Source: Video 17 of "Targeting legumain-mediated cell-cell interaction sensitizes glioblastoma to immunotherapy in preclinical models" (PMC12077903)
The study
The authors ask what LGMN, a protease highly expressed in tumor-associated macrophages, does in macrophages and in glioblastoma cells, using patient single-cell RNA data, cultured cells and mouse tumor models.

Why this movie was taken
It is one of four (Videos 16-19) of mouse Raw264.7 macrophages given LGMN recombinant protein (10 ng/mL), with or without the STAT3 inhibitor WP1066 or the GSK3β inhibitor AR-A014418 (20 nmol/L each), to measure movement speed. The caption does not say which condition this is; from the order in the text it is probably LGMN protein alone, but this is unsure. Cells were in 96-well plates in an Incucyte live imaging system, with images every 15 min for 24 h according to the methods. Single panel; grey images without a described fluorescent marker. The coloured circles and lines are an overlay from TrackMate, the tracking software; what the colours mean is not stated. No clock or scale bar is printed.

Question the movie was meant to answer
How do the macrophages move under this treatment, and how fast?

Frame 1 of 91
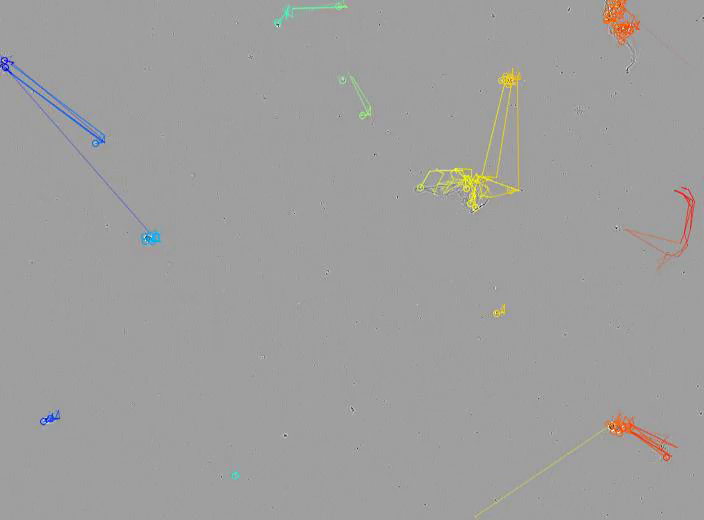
The system is a sparse culture of Raw264.7 cells, a mouse macrophage line, on the floor of a plate well. Adherent macrophages generally crawl by pushing out actin-rich protrusions, gripping the substrate through integrins and pulling the rear forward by actomyosin contraction, often turning as they explore. LGMN is mainly a lysosomal asparaginyl protease, but secreted LGMN can bind integrin αvβ3 at the cell surface (PMC11279811), so added protein could act from outside the cell. The STAT3 and GSK3β inhibitors used across the series test whether those signalling proteins link LGMN to motility; this well probably received LGMN alone.

At the start, the few likely cells are small, compact and bright-rimmed, with tight groups near the lower right edge and at a small site left of centre. No broad lamellipodia can be resolved, so the cells may be weakly spread. Many untracked specks are probably debris, and the curled, fibrous structures at two tracked sites, each much larger than a cell, are probably not macrophages.

The tracks already extend beyond the current markers, so they include positions from later in the recording and are not movement seen so far. Their compact tangles would suit local wandering by macrophages, but long straight segments joining distant sites could be linking errors, which would inflate measured speed.

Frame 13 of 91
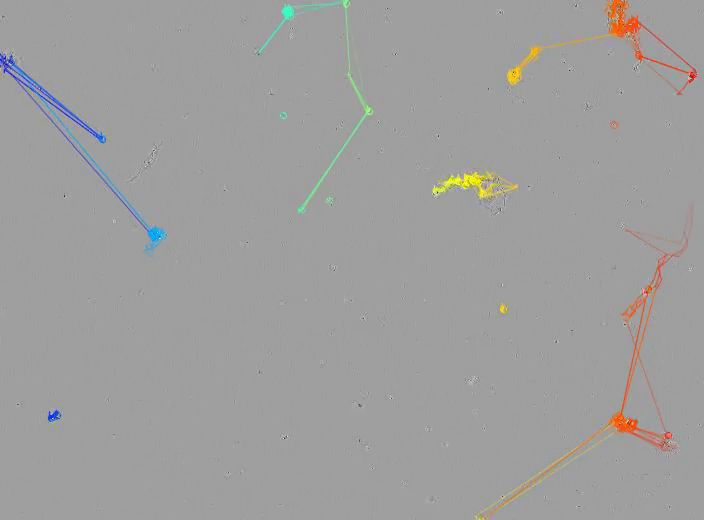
The small group of macrophages left of centre stays together on its site over roughly three hours, and its track begins to add a second lobe below, so the cells are rearranging or spreading there without leaving. The lower right groups also hold their places.

The longest travel is by a small bright-rimmed object near the right edge, marked by two or three circles, which follows a curved path too smooth for a linking error. It may be one macrophage or a few moving together. Persistent crawling is possible, but passive drift explains it at least as well: a loose granular clump appears below the central structure at about half an hour and moves downward at nearly the same rate, then turns leftward with it and stops at about two hours. Early steps of nearly three marker widths in 15 minutes also suggest carriage by fluid. Convection currents or loose settling could do this.

A long, rippled strand appears fully formed toward the left at about two hours and then slides down and leftward while tilting. A spreading cell would probably widen over several frames, so this is more likely a fibre settling into focus. The tracks fade in and out around the current time.

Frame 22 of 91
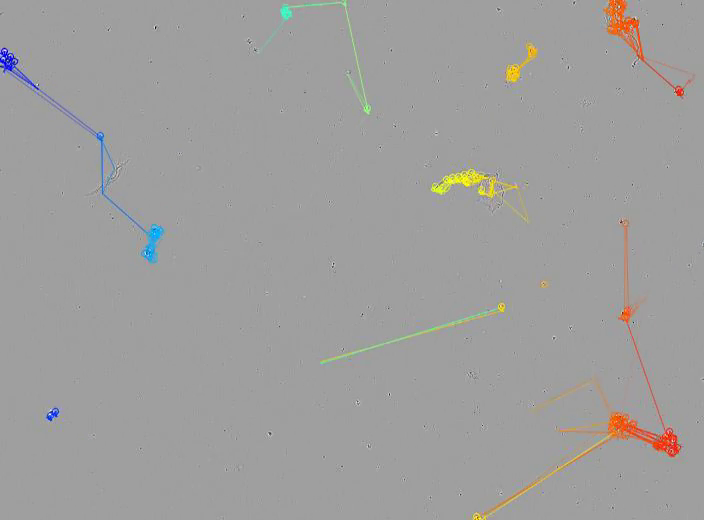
The left macrophage group lengthens over about two more hours into two touching lobes on the same site. Because the tracks show only a few hours around each moment, this is not mere build-up of old lines; the cells are probably spreading apart, and division may contribute. The lower right site beside the main cluster also fills with markers, while the fibrous structure at the top right keeps the same track area, so shared jitter alone does not explain the expansion.

The rippled strand slides further left by most of its length and bows, then stops by about the middle of this interval. The object near the right edge completes its path at about four hours and halts beside a fixed speck. The two travelled in the same general direction and stopped within about half an hour of each other, although they are far apart. Two macrophages could pause together by chance, but a fading fluid current is the simpler guess. If the right-edge object is a cell, it may instead have attached and lost polarity.

The later straight links from this site to other fixed specks are not crawling and would inflate speed. The central structure keeps its outline and place, fitting a fibrous clump.

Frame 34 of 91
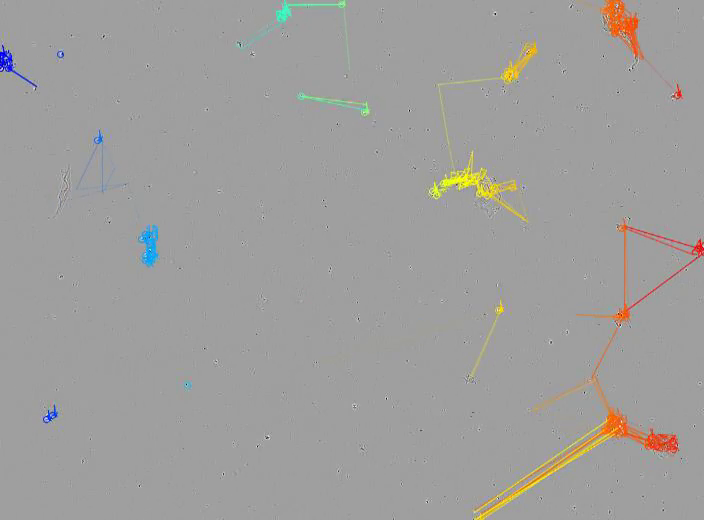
The left macrophage group stays compact for another three hours as a narrow column of bodies in contact, and the main lower right cluster gains markers and area. Macrophages are thus rearranging, and perhaps accumulating, at fixed sites and not dispersing across the well. Raw264.7 cells commonly grow as touching groups, so adhesion to neighbours may keep their movement local.

The rippled strand lies still for the first hour or so, then slides left by about its own length during the second half and rotates toward upright. It keeps its length and crumpled outline throughout. A macrophage moving along a broad side would be expected to remodel its edge, so a loosely attached fibre shifted by fluid fits better, although the identity cannot be proved without a stain.

Many separate tracks carry matching short upward spurs, which points to whole-field jitter, not crawling. The central structure and the granular clump below it stay put. The site where the right-edge object halted shows no renewed travel, so it gives no evidence that a macrophage resumed migrating.

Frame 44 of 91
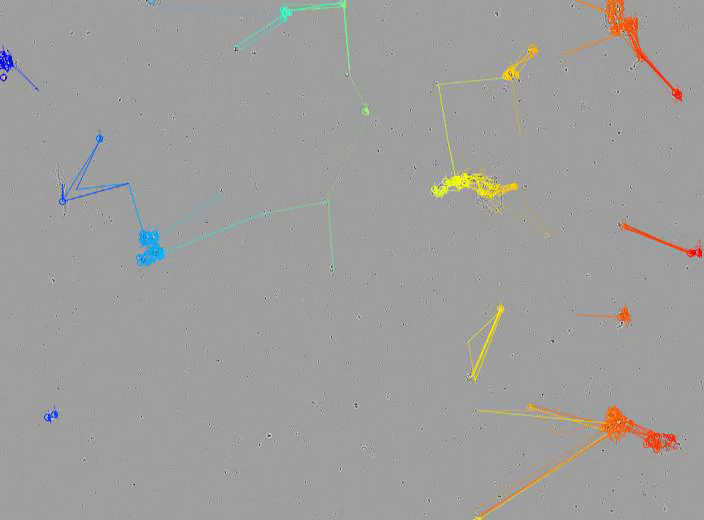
The left macrophage group changes from a narrow column to a broader patch over about two and a half hours, with separate bodies now marked side by side. Its tracked area rises by about a third without the site moving, so the cells are probably pushing outward from a common point, by local crawling, division or both. The lower right clusters hold steady over the same time, which shows that expansion is not simultaneous everywhere.

The rippled strand makes little net shift, but for the first hour it pivots past upright to tilt the other way before coming to rest. Turning as one piece while keeping its crumpled outline is what a fibre loosely held at one point would do. Its slimmer look and faint lower end need no cellular retraction.

The tracker now marks the strand's lower end and links it to fixed specks, so non-cellular material is entering the speed data. Other straight links likewise join stationary sites. No single macrophage convincingly crosses the field, even though such jumps would give the tracks high apparent speeds.

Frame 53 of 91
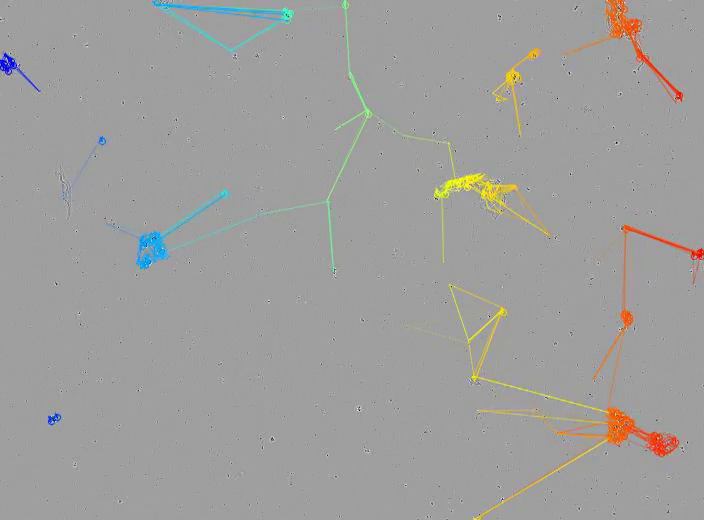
The left macrophage group opens into a ring of about four marked lobes around a small gap over roughly two hours, and its tracked area grows by about a fifth. Cells are therefore moving a short way apart within the group while staying in contact around it. Local crawling or division could each produce this, and the bodies are too poorly resolved under the overlay to see a cell split. The main lower right cluster changes little in area, so its cells probably jostle in place.

The rippled strand stays at rest; its slight shift matches a small displacement shared by the fixed specks. Its lower end looks longer, but the field's focus briefly changed, so this is probably visibility and not a cell process extending. A fibre that has settled would look the same as it does here.

The new long segments on the right connect specks that were already there, with no cell seen crossing between them. They would raise measured speed without reporting macrophage migration.

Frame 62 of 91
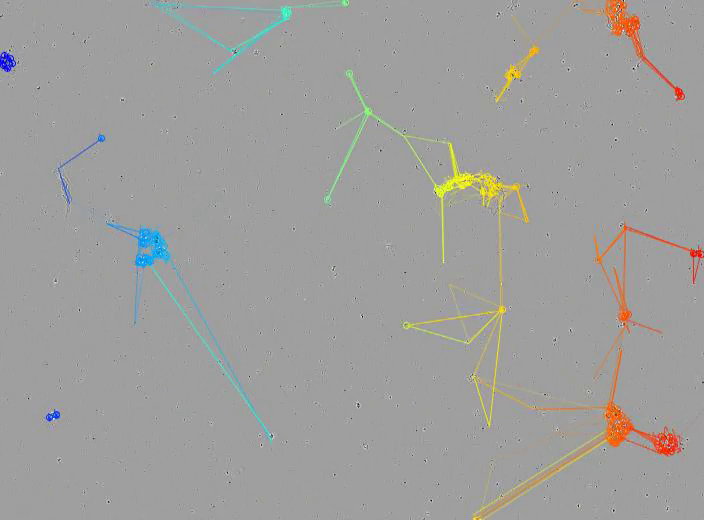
The left macrophage group fills in over about two and a quarter hours, as its four lobes thicken and the gap between them narrows. Its tracked area grows by about a quarter, and the main lower right cluster by about a fifth. Macrophages remain on their home sites, so the motion visible here is local spreading and probably some proliferation, not dispersal. Neighbour contact and substrate adhesion could both restrain individual cells, though neither is reported by these images.

The rippled strand stays fixed once the shift shared by the specks is allowed for. Small differences in how much of its lower end is visible are no greater than those caused by focus and by the track now lying over it.

The tracker joins points along the strand to a neighbouring fixed speck, and the new long segments, including those from the left group to a distant speck, show no cell crossing between their ends. Such steps report hopping detections. The culture therefore shows expanding groups but gives no convincing long-distance macrophage travel, whatever the treatment.

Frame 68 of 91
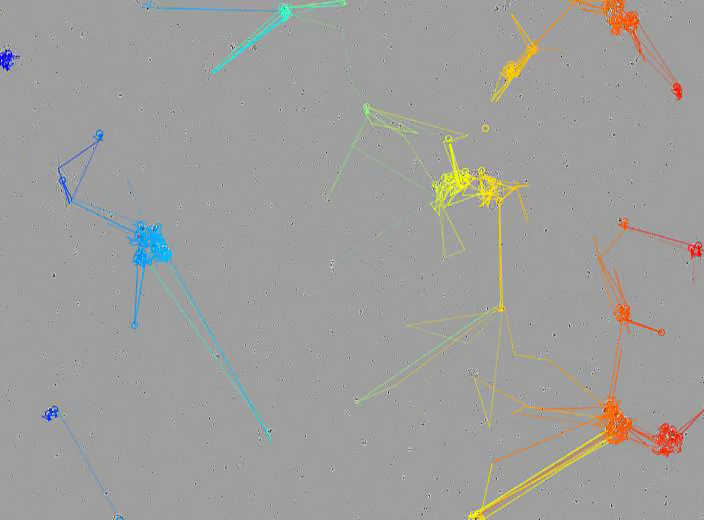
Both tracked macrophage sites expand over another hour and a half. The left group adds bodies along its upper margin and its tracked area grows by about a quarter, while the smaller of the two lower right clusters grows by nearly half. The fibrous structure at the top right, tracked in the same way, stays constant in area, so shared jitter cannot account for the difference. Cells are probably crawling outward from crowded contacts and dividing, but no individual division can be followed under the overlay.

The rippled strand keeps its place once the small upward shift shared by all the specks is allowed for, as a settled fibre should.

The tangle over the central structure also broadens, but through long spikes to outside specks, and focus briefly flickers near the end of the interval. That is weak evidence for cell movement, unlike the compact filling of the left and lower right sites. The new straight links, including one from the lower left site to the field's edge, have no cell travelling along them and would only inflate measured speed.

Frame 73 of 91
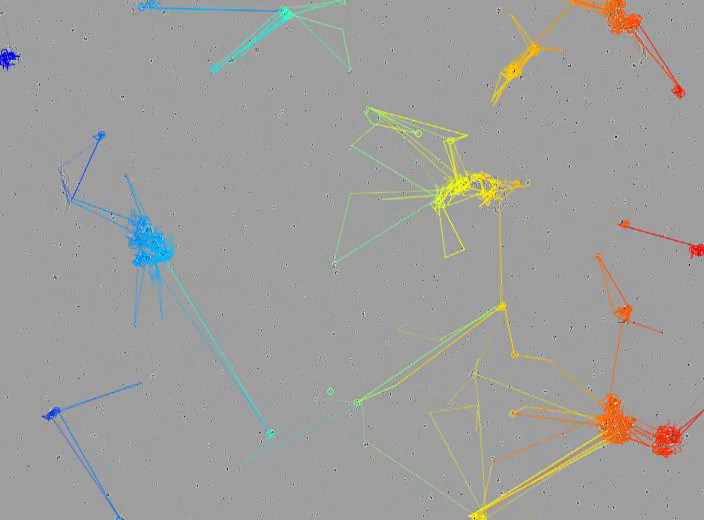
The left macrophage group is expanding quickly, with its tracked area up by nearly a third in an hour and a quarter and markers spread through a broader, irregular patch. This is too fast for division alone if frames are 15 minutes apart, so cells are probably also crawling outward and separating enough for the tracker to detect more of them. The main lower right cluster grows more slowly and extends a lobe upward. Expansion from a shared centre gives real macrophage movement, but over short distances.

The rippled strand shows again as the track over it fades. It keeps the same site and crumpled outline, which fits a settled fibre.

The granular clump below the central structure also keeps its place. The tracker picks it up only in some frames, so its track breaks or jumps while the object stays still. Nearby, a marker moves in large steps along the kinked track from the lower right cluster, but no cell body travels with it. It probably hops between fixed specks.

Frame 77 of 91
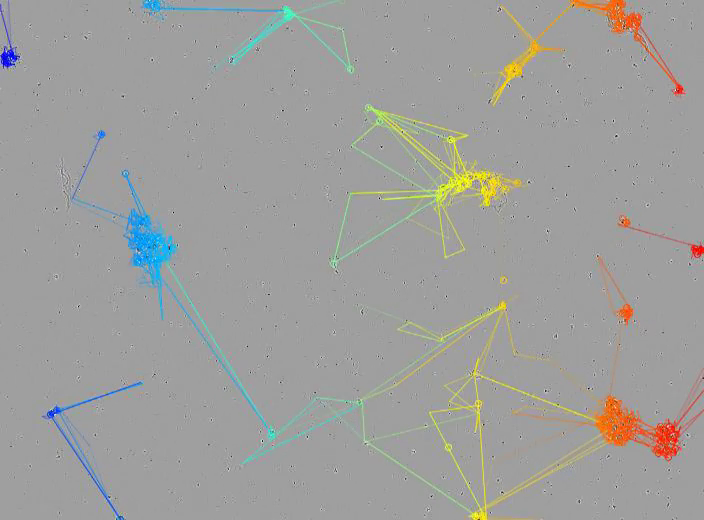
The left macrophage group keeps spreading, gaining about a fifth in tracked area over roughly an hour and reaching further down. The neighbouring lower right clusters keep their sites, and the smaller one fills and widens toward the larger. In crowded groups like these, cells at the margin can advance into free substrate while those inside are hemmed in by neighbours, which is a probable reason why the patch enlarges without any cell crossing the well. The tracker may also swap between closely packed bodies, so short steps inside a patch mix real jostling with identity errors.

The rippled strand, now almost free of overlay, keeps its narrow outline at the same site, with neither edge advancing.

Between the lower right clusters and the central structure, markers appear at separate specks and vanish within a frame or two, and no cell body crosses between them. These segments therefore say nothing about the treatment's effect on macrophage speed.

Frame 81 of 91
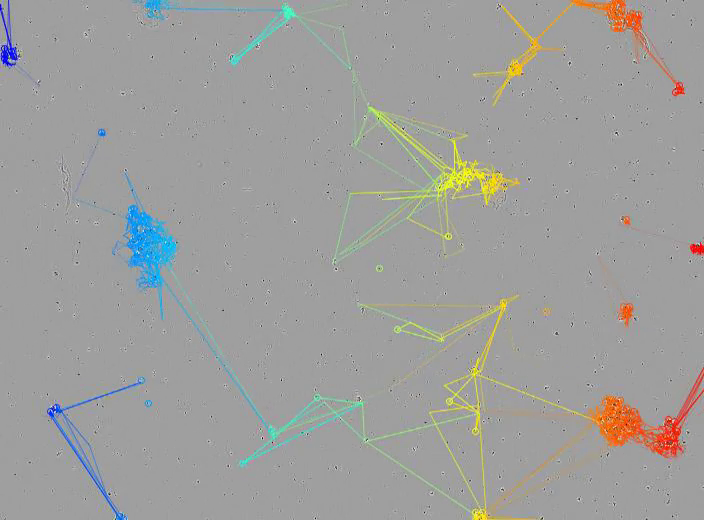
The macrophage groups continue to enlarge over another hour. The left group gains nearly a fifth in tracked area and now has a distinct lobe below, while the smaller lower right cluster grows by about a third and its markers bridge part of the gap to the larger cluster. Local outward crawling, division and cells becoming easier to separate could all add to this. The absence of long journeys does not mean that the cells have lost motility; it means their visible movement is confined to the margins and interiors of groups.

The rippled strand keeps its place once the slight upward shift it shares with the specks is allowed for. The scalloped edge of the central structure also stays put, and its small changes in sharpness are no greater than frame-to-frame flicker, so they give no evidence of ruffling.

Free specks in the well have become far more numerous than in the first hours. Shed debris, vesicles or contamination could explain them. New isolated markers and links fall on such specks, so they report no macrophage migration.

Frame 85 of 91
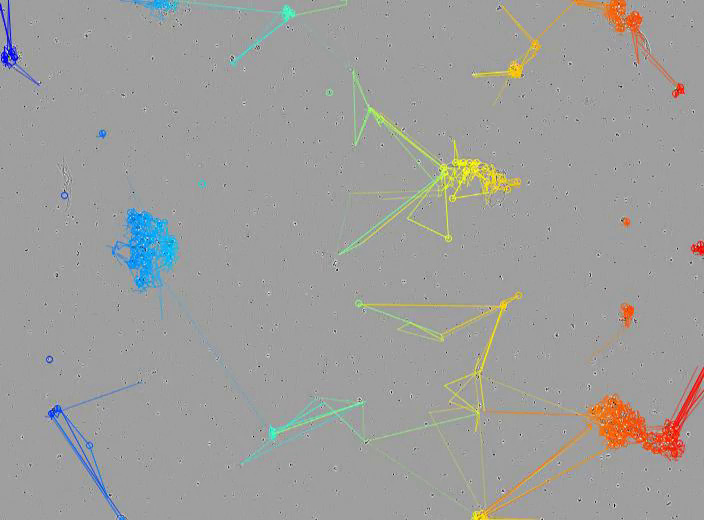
The two lower right macrophage clusters meet over this hour, as the smaller one extends toward the larger and marked bodies fill the gap between them. Their combined tracked area grows by about 15 percent, so this is spreading at the margins and not just more lines drawn on one spot. The left group also enlarges slightly and puts out a small side lobe. Merging will limit free edges where the clusters touch, and closely packed cells become harder for a tracker to tell apart.

Raw264.7 cells usually divide about daily or faster, so proliferation may contribute, but an hour of growth cannot separate division from crawling.

The rippled strand keeps its wavy outline and place beside the same specks. The tracker marks it only at the end of the interval and as an isolated spot. The new long links to the lower right cluster have no travelling cell along them, so apparent steps of that length are not macrophage migration.

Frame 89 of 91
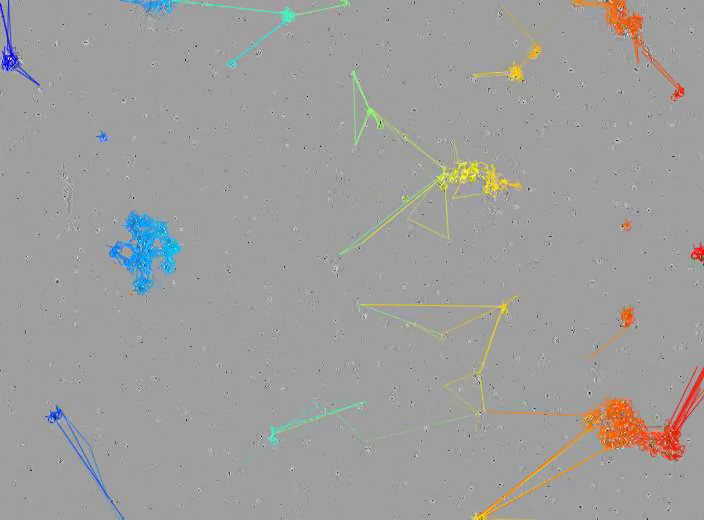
The left macrophage group now appears as a lobed patch, because its track lines thin and marked bodies become visible along each arm with gaps between. Many small bright-rimmed bodies at one expanding site fit a colony of macrophages with irregular margins better than a single wandering cell or hops among scattered debris. Its tracked area levels off over the hour, but fewer future positions remain to be drawn as the recording nears its end, so this does not show that spreading has stopped. The lower right clusters stay joined as one broad patch.

The rippled strand keeps its place once a slight downward shift shared by the specks is allowed for. Its outline turns faint and grainy, but specks across the whole well blur and pale at the same time, which points to focus.

Most markers on isolated specks vanish during the same blur, so those breaks in the tracks probably report lost detection and not cells stopping or leaving.

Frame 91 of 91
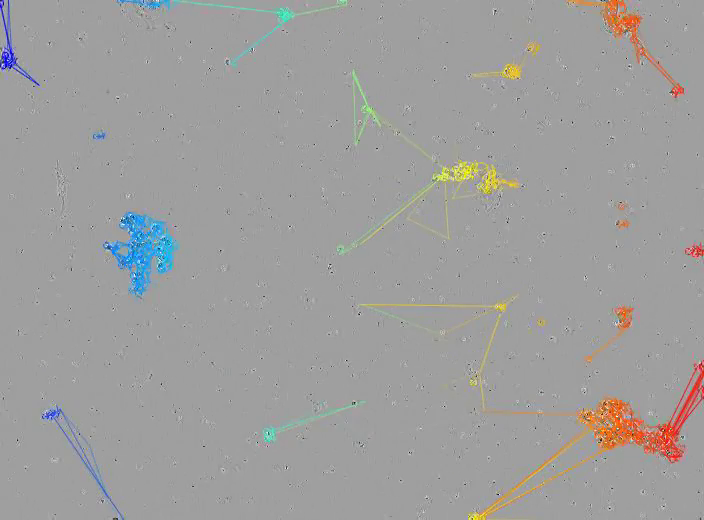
The macrophages end the recording as broad, joined groups, with separate bright-rimmed bodies visible in the lobes of the left patch and across the lower right one. In the last half hour neither patch visibly moves as a whole. The slight sideways shift of the rippled strand is shared by the fixed specks, and its outline sharpens again, so it remains a stationary fibre-like object and not evidence about macrophage polarity.

Across the movie, the clearest cellular change is local expansion. The left group's tracked area rises about sevenfold between the third and twentieth hours, and the lower right pair about threefold before the two join. Short-range crawling, division and better separation of packed cells probably all contribute. The early travel near the right edge may be a macrophage, but it began in parallel with drifting debris.

Long straight tracks link fixed sites, and some tracks follow debris, so this well gives little reliable single-cell speed and, alone, cannot show what LGMN does.

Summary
Macrophages crawl by extending an actin-rich front, gripping the substrate through integrins and contracting the rear; the movie shows only the resulting movement. The main cellular event is expansion of macrophage groups at fixed sites. The left group grows from one small knot to a lobed patch, about sevenfold in tracked area between 3 and 20 h (frames 13 to 81). Two lower right clusters grow about threefold together and meet by about 21 h (frame 85). Tracks fade after about 2.5 h, and a fibrous site tracked in the same way stays constant, so line build-up and jitter are weak explanations. Crawling outward, division and easier detection of separated cells probably combine.

Long travel came early. A small object descended near the right edge until about 4 h, but a loose granular clump began moving beside it in time, rate and direction, so drift is at least as likely as crawling. The long, rippled strand on the left appeared fully formed at about 2 h (frame 9), slid and turned in stages, and rested from about 9 h. It is probably a fibre.

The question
The movie answers this partly for how the macrophages move, and not for how fast or whether treatment matters. They mostly move short distances within expanding, touching groups; no body identified as a macrophage clearly crosses the well by crawling. Straight links between fixed specks, tracks on debris and fibres, and swaps between packed cells all distort speed. There is no scale bar, and the condition is unconfirmed. Videos 16, 18 and 19 from the same series also show groups enlarging and specks accumulating, so neither feature is special to this well, and which of those wells is a control is not stated here.

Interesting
1. The left group more than doubles its tracked area in under 5 h (frames 62 to 81), faster than division alone should allow. Either spreading and detection add to growth or the true frame interval is longer than 15 min. I am confident in the expansion and not in its cause. Nuclear-labelled cells, raw time-stamped images and EdU counts would separate these, and would show how far growth mixes with motility in the speed data.

2. The right-edge object and the granular clump first move downward at nearly the same rate and then turn leftward. Fluid drift is my preferred guess, at moderate confidence; a macrophage could have been carried and then attached. Inert beads in a cell-free well and a viable-cell dye would tell crawling from drift.

3. Small specks become roughly eight to ten times more numerous by the end. Settling debris, released vesicles, cell fragments or contamination could explain them; focus affects their visibility. I am confident in the increase but not in its cause. Cell-free and vehicle wells, a viability dye and a contamination check would distinguish these.

